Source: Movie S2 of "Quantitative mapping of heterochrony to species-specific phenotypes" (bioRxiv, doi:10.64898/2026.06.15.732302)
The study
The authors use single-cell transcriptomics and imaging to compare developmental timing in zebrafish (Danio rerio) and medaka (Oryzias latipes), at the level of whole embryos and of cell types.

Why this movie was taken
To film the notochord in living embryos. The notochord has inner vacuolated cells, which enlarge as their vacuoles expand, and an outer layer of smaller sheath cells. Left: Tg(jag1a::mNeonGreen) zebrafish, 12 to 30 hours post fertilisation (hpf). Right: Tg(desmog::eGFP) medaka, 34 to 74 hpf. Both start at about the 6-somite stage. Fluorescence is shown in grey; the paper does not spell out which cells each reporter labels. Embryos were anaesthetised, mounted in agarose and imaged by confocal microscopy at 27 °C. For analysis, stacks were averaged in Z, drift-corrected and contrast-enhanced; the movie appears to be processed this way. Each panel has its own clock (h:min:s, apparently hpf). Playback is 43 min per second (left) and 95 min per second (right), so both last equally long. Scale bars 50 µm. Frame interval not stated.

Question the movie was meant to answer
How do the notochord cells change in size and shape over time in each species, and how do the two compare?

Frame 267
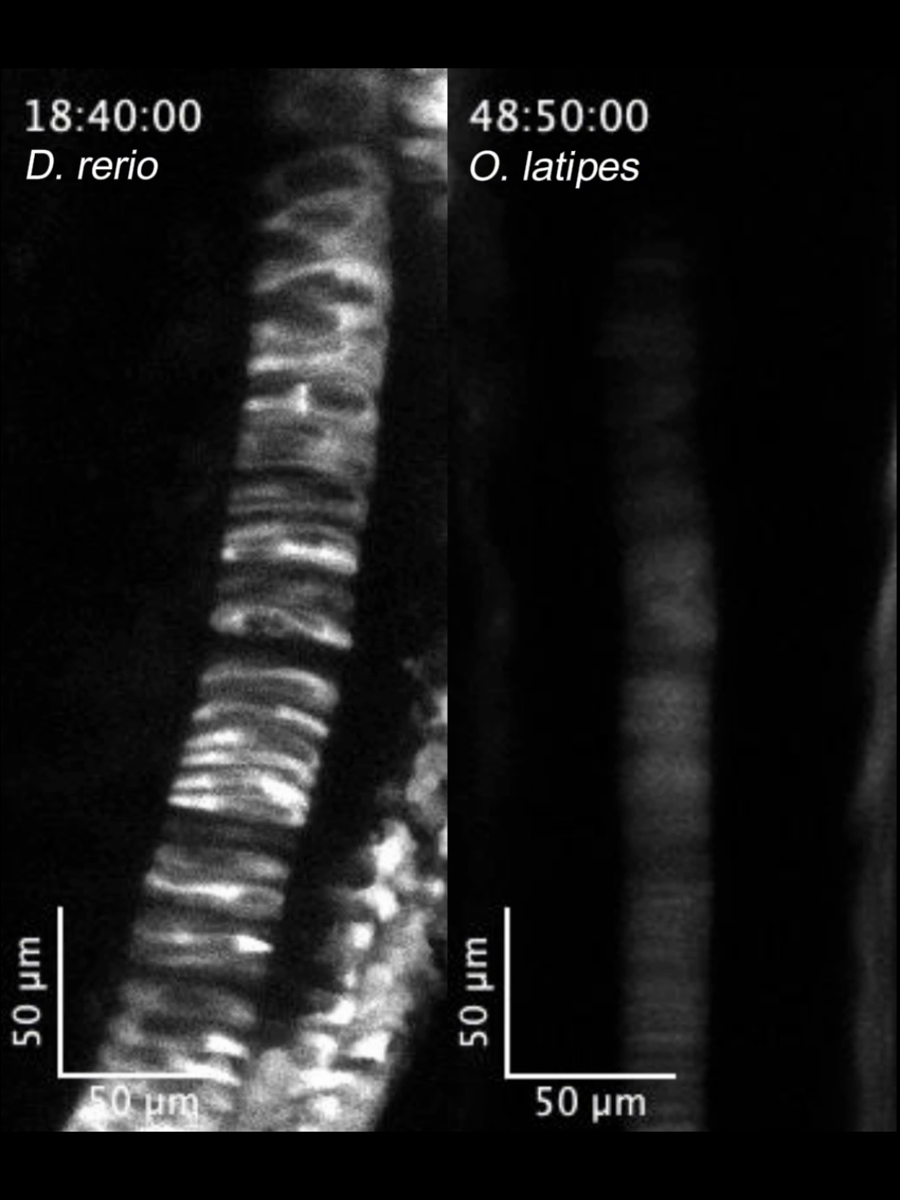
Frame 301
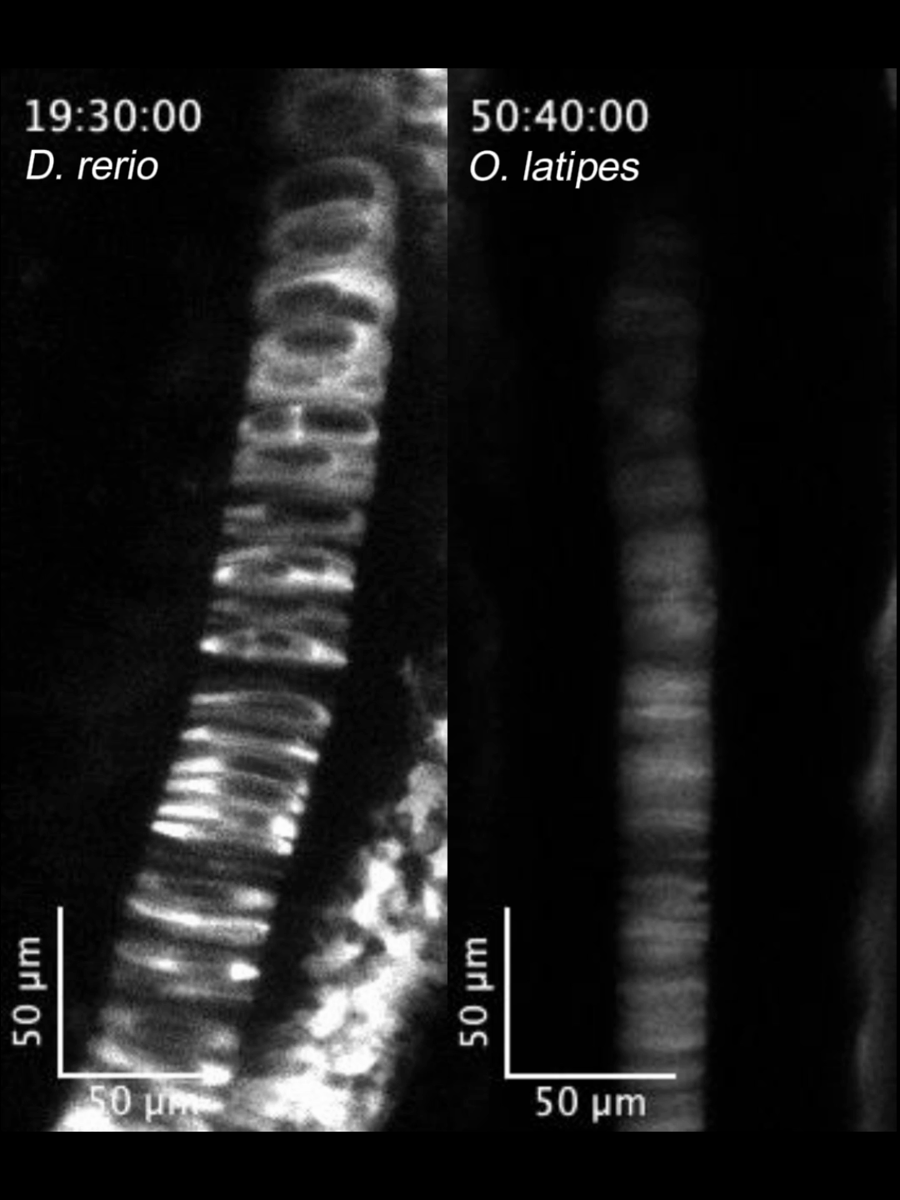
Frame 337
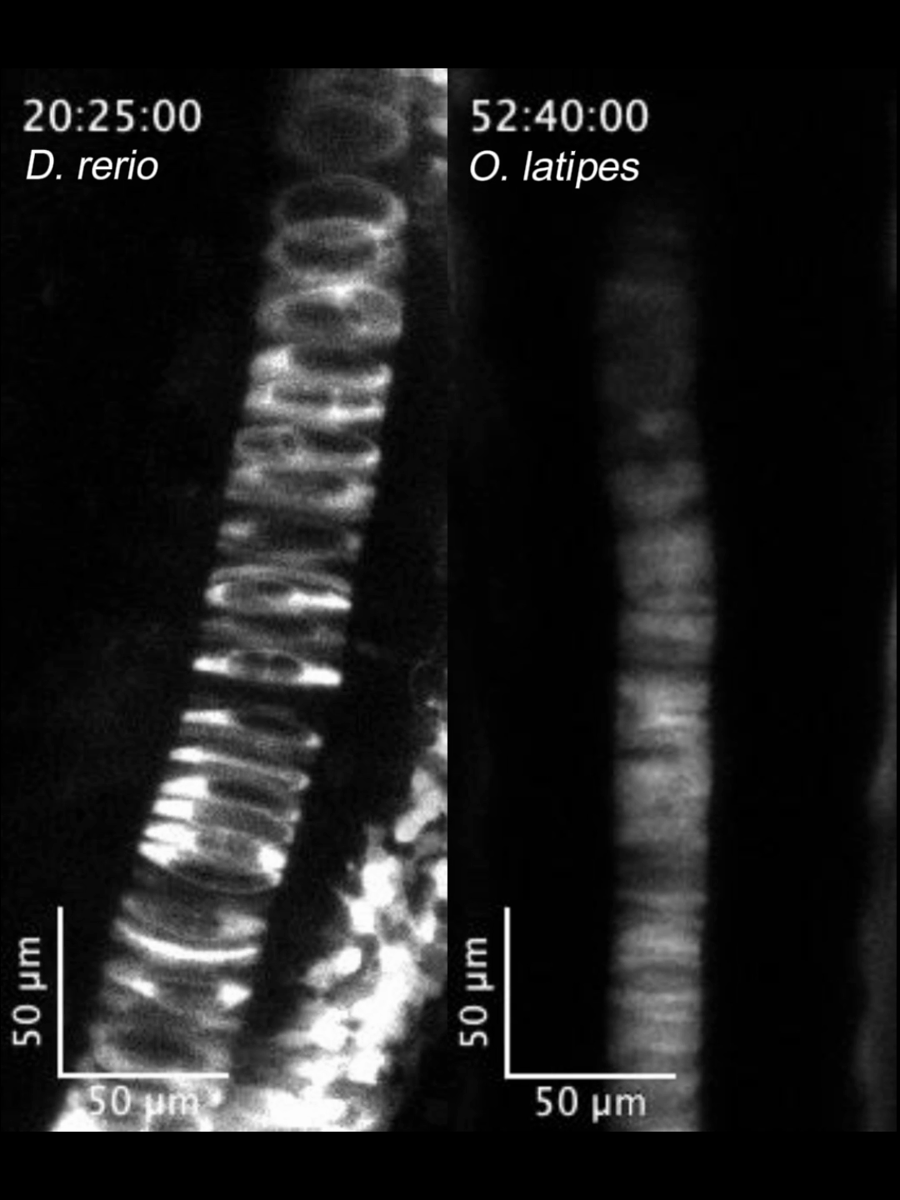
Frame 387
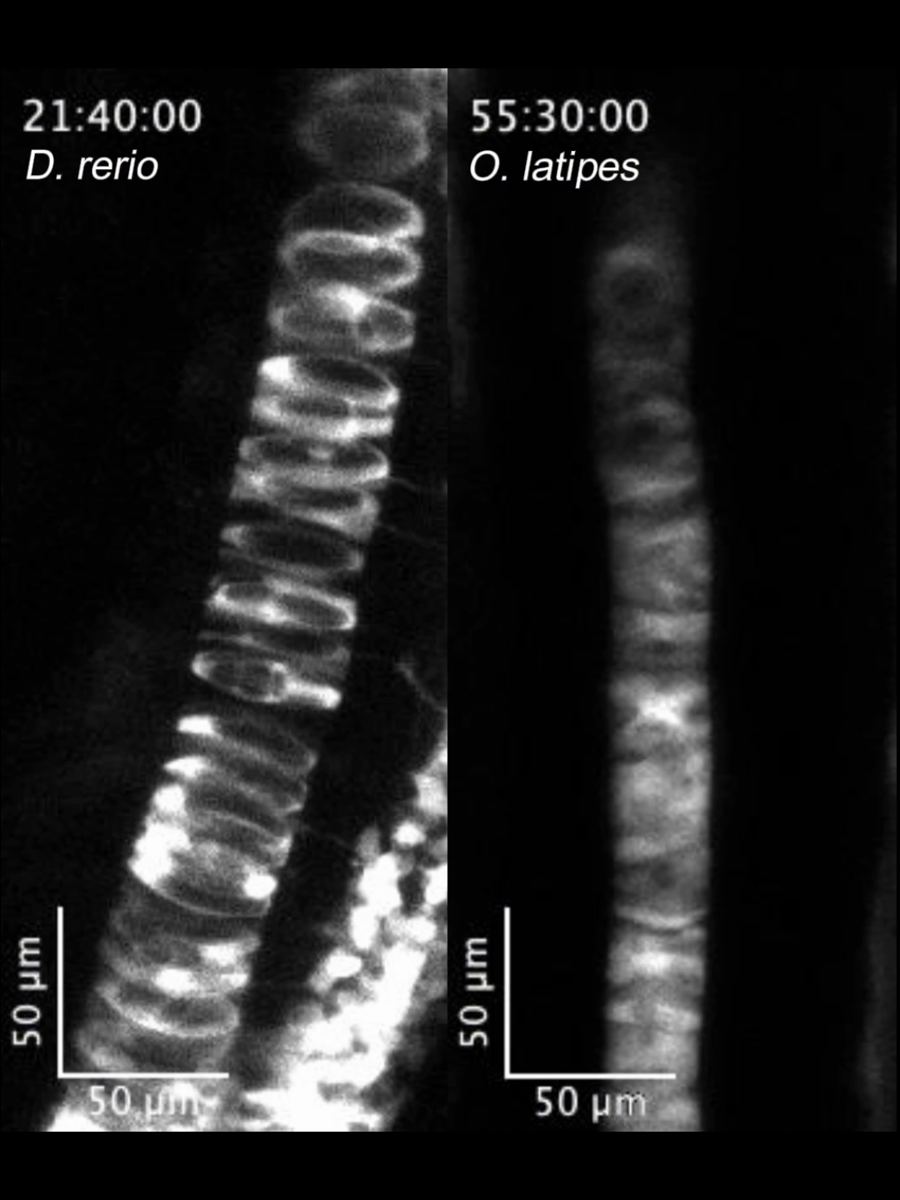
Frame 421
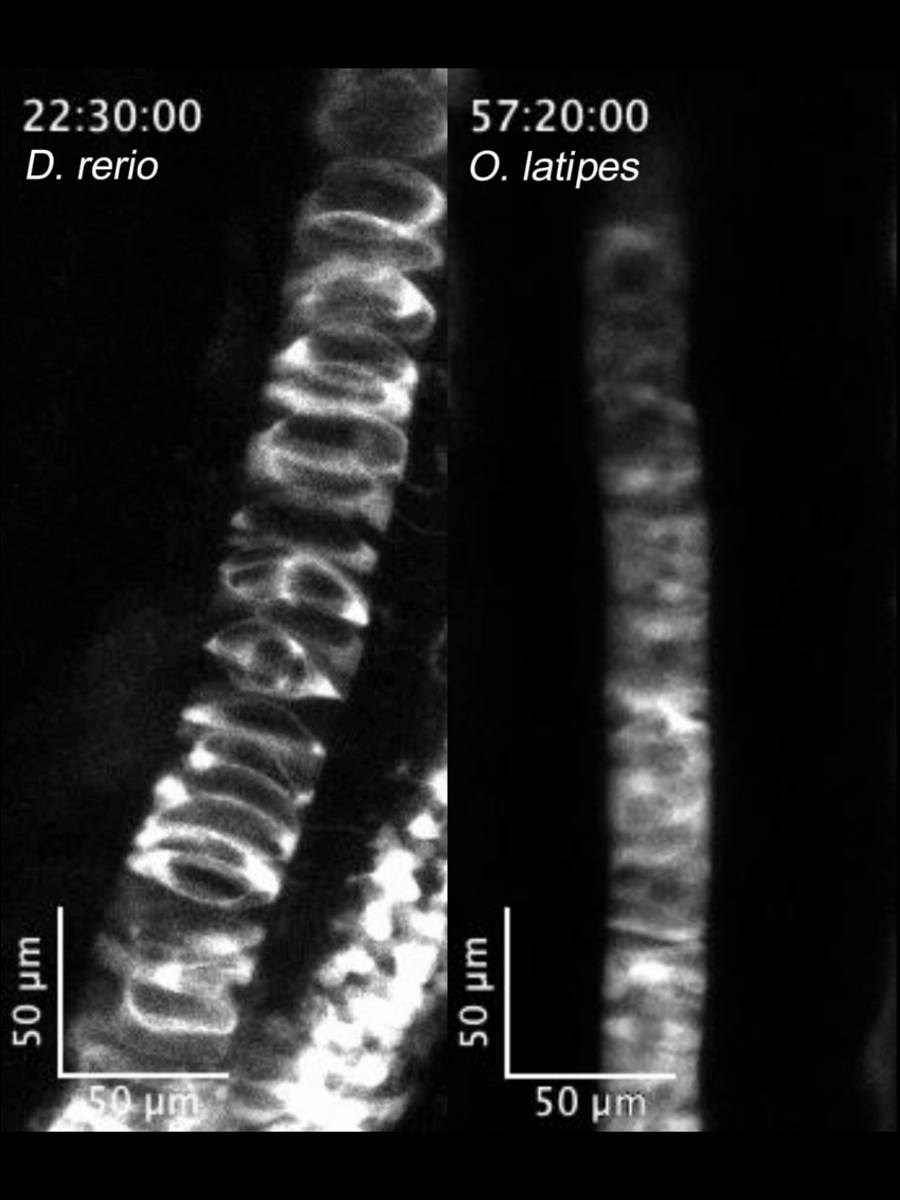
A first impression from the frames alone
Vacuoles open with different geometry: full-width ovals in zebrafish, small round pockets in medaka. Zebrafish vacuoles first become clear as ovals spanning most of the column (about 25-28 by 10-11 µm), inside flat single-file cells. Medaka pockets appear as round spaces about 10 µm across. By 60-63 h the medaka rod is a mosaic with more than one pocket across its width and thick desmog-positive cytoplasm between them. So the medaka notochord may not be a slower copy of zebrafish: its cells may lose the coin stack before large vacuoles form, or start with several small vacuoles. Different reporters, averaged stacks and unmatched axial levels are alternatives.

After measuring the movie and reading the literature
Notochord vacuoles: flat in zebrafish, rounder in medaka
In this movie of one zebrafish and one medaka embryo, the dark spaces that open in the notochord are flat ovals in the zebrafish (10 of 11 more than twice as wide as long) and roughly round in the medaka (0 of 8), but the embryos carry different fluorescent reporters, so a species difference in vacuole shape is not proven.

What could not be tested comes first: there is one embryo per species, no shared membrane marker, no single optical sections and no matched body level. The contrast below is seen in two rods; its cause and its generality are not.

The first reader saw flat, full-width vacuoles in zebrafish and small round pockets in medaka, and suggested that medaka may lose its coin stack before vacuoles open, or begin with several small vacuoles.

The shape contrast is in the pixels. I straightened both rods and applied one pocket finder. Pockets more than twice as wide as long number 10 of 11 in zebrafish at 20:30 and 0 of 8 in medaka at 63 h. The gap persists at every matched pocket area, in wall-to-wall widths (2.0 against 1.1), and after blurring zebrafish. In an idealised averaged projection a wide flat hole stays wide.

Several measurements go against the first description. The share of rod width spanned overlaps, 0.58 against 0.49 wall to wall and no clear difference at half depth. Zebrafish pockets also begin small: 2 of 3 clean tracks start under 10 µm across, against 4 of 5 in medaka. Zebrafish discs can hold two holes. Medaka pockets flatten slightly by 74 h. In the few clean tracks the ratio rose in 3 of 3 zebrafish and 1 of 5 medaka pockets, a hint and no more.

The proposed order of events is contradicted in this rod. As medaka pockets appear, left and right sides still share transverse bands (correlation 0.51-0.58), fading to chance near 62 h. One dim full-width band keeps its bounds while a pocket opens inside it. The paper's stained medaka notochords also look striped at 50-58 hpf. Vacuoles per cell cannot be counted without membranes.

The best reading is a shared beginning inside discs followed by different inflation, sideways in zebrafish and more even in medaka. The main rival is the reporters: jag1a marks cells that will vacuolate; if the medaka reporter also fills sheath cells, averaging would paint bright material over vacuole margins. This is untested.

The paper shows the same images and plots cell area, with later onset and smaller final diameter in medaka, as timing. Vacuole shape was not found in the passages, figures or papers I read. The nearest opened, PMC9170247, describes the zebrafish sequence only. Seleit 2020, on the medaka notochord, could not be read and may already show this.

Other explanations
1. Reporter and overlay (about 35%). jag1a-positive cells become vacuolated cells and Notch-active neighbours become sheath (PMC9170247), so zebrafish outlines mainly vacuolated-fate cells. If desmog::eGFP also fills sheath cells (not stated by the paper, not tested), averaging would lay bright sheath over vacuole margins and make them look smaller, rounder and thick-walled. Strong early col11a2 in medaka makes this plausible.
2. Same process at an earlier step in a narrower rod (about 15%). For: both begin small and medaka flattens slightly. Against: ratios differ at every matched area.
3. Several small vacuoles per medaka cell: cannot tell without membranes; paired holes occur in zebrafish too.
4. Pure blur or Z-averaging: unlikely.
5. GFP-excluding nuclei: unlikely for growing, deepening pockets, possible for the smallest.

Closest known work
Nearest opened: PMC9170247. Same: zebrafish coin-shaped cells in single file become vacuolated or sheath; jag1a marks vacuolated fate. Left as new: measured pocket shape over time beside medaka.
PMC7012607 (opened): one vacuole per zebrafish cell; says mature vacuolated cells are similar across zebrafish, frog and pig. Differs: no medaka, no onset shape.
PMC8327291 (opened), PMC13615686 (opened): zebrafish vacuole growth; no medaka vacuole shape in the passages read.
PMC12702678 (opened): medaka notochord length; no match for vacuoles.
Not opened: Seleit et al. 2020 Dev Biol (medaka notochord, cited in a check, not found), which could already show medaka vacuole shape; Norman et al. 2018, known only through PMC7012607.

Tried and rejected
First-pass detection without interior filtering mixed in edge wedges and dim whole cells and gave smaller ratios (zebrafish 1.2-2.2, medaka 0.6-1.2); replaced by closed, solid, interior pockets. Loose tracks in a check contained jumps and merges and mixed in edge pockets; claims on tracks now rest on the stricter a check, which keeps few. The fixed-point tracker locked on the window edge in frames 331-375; its axial widths include the dim band and are not used. Zebrafish rod width is unreliable after about frame 450. Ten literature searches found no comparison of vacuole shape in the two species.

